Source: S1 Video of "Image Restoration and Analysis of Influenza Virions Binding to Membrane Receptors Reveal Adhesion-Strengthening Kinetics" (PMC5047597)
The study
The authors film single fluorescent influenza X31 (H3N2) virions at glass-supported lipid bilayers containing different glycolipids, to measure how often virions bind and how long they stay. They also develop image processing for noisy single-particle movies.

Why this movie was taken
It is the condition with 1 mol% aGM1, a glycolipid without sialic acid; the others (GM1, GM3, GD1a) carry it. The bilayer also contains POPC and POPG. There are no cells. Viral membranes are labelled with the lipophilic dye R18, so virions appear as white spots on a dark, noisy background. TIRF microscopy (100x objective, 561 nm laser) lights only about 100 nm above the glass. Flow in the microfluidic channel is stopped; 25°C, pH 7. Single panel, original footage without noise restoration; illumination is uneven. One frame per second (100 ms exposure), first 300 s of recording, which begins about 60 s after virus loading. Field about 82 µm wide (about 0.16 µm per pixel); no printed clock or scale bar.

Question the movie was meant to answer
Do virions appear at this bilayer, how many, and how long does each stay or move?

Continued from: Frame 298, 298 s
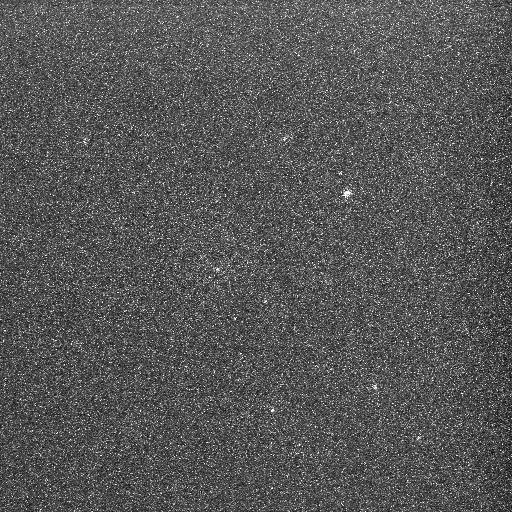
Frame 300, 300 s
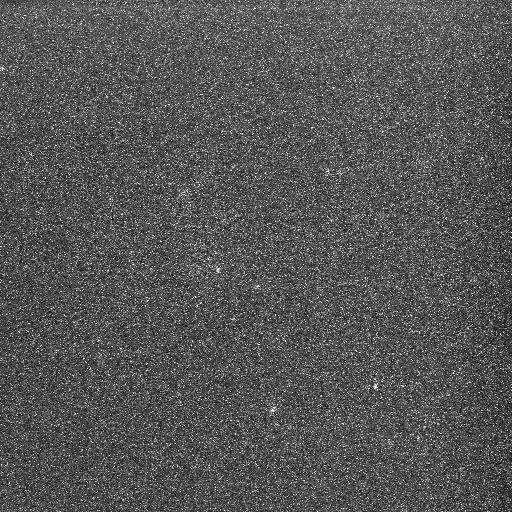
The aGM1 bilayer ends the recording still holding its three long-lived bright virions. The central and far-right virions have held for all 300 s and the lower-middle one has sat at its final spot for over 4.5 min, so lasting contact without sialic acid is possible but rare, probably at defects or on unusually adhesive particles.

The very bright particle seen at 298 s is gone at 299 s, so it was an uncaptured visitor, as was a fainter one in the upper left. The upper-middle virion also disappears at 299 s, after sliding for 49 s; its few contacts probably broke. Diffuse spots at 300 s, including one above the central virion, are probably new particles passing near the surface.

Two virions move more slowly than free diffusion would predict: a faint one beside the central virion steps about 2 µm, then 0.5 µm, and a spot there has stayed within about 2.5 µm since 286 s, so it is probably sliding on a few lipid contacts. One at the left edge moves about 1 µm, too short a track to judge. The faint particle below the central virion, held since 211 s, flickers near the noise but is still in place.

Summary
Influenza virions normally hold a membrane through many weak bonds between hemagglutinin (HA) and sialic acid. aGM1 offers no sialic acid, so virions arriving by diffusion must rely on other contacts. Throughout the 300 s, this bilayer held only about three to six bright virions at once, with no steady accumulation of them. The central and far-right virions were in place at 0 s and never left. The lower-middle one arrived at about 2 s, slid about 3.4 µm between 24 and 27 s, then stayed fixed. About ten other captures held for about 3-75 s, for example at the uppermost site (0-10 and again 32-63 s), near the left edge (124-199 s), and high in the field (185-220 s). Most ended within a second at full brightness, which means release rather than bleaching; the far-right virion hardly dimmed in 300 s. Several virions slid, at 0-12, 118-133, 196-233 and 250-298 s. Much fainter fixed spots did accumulate slowly. One virion, at 274-280 s, spread into a lasting halo, the only event that resembled lipid mixing.

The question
Virions do appear at this bilayer, but few stay. Clear bright spots number about four to five per frame from start to finish. Residence ranged from a second or less to the whole recording: three virions lasted over 4.5 minutes (a minimum, since two landed before filming), one site was occupied for about 75 s, several virions held for about 26-43 s and others for 3-10 s. Mobile virions stepped about 1-1.6 µm per second, or 0.3-0.6 µm²/s, well below a free virion; gaps in the longer tracks leave some identities uncertain. Counted the same way, the companion recordings show about 7 rising to 13 spots per frame on GM1, about 40 rising to 110 on GM3, and 300-380 on GD1a, where crowding merges spots. Binding without sialic acid is therefore a low background, though not far below GM1 at the start. One field per lipid cannot give an error on this.

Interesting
Sticky spots: the uppermost site held a virion, stood empty for about 20 s, then held one again within about 0.1 µm. I am confident of the coincidence; whether a defect caught a second virion or the first one returned is open. Repeated landings at the same spots after washing, or imaging a labelled bilayer for defects, would separate these.

Faint fixed spots: about ten sit at fixed places from the first minute to the end, and roughly eight more land and stay, at about 85, 152, 211 and 243 s for example. They shift with the stage like the bright virions, so they are real objects at the surface. They may be weakly labelled virions, fragments or dye particles; a second, protein label would tell. They mean that the count of bound virions depends on the brightness threshold.

Sliding and pinning: at least four virions slid for 12-49 s without sialic acid. One of them stopped for 12 s and moved on, and another paused for 5 s. A few contacts with mobile lipids, interrupted by defects, could explain this. Faster tracking, a gel-phase bilayer and varied POPG or salt would test whether lipid mobility and charge control it.

The spreading virion: its core faded from 274 s while the signal within 3 µm did not fall. X31 hemifusion at neutral pH has occasionally been reported [PMC3578201], but here there was no sharp flare and the halo dispersed too slowly, so I am unsure. An HA inhibitor or a content dye would test it.

Broad glows, strongest at 12-13 and 178 s and weaker at 195 s, vanished within seconds while held virions stayed fixed. They are probably R18-labelled aggregates or membrane fragments in solution; I am fairly sure they are not fusion.

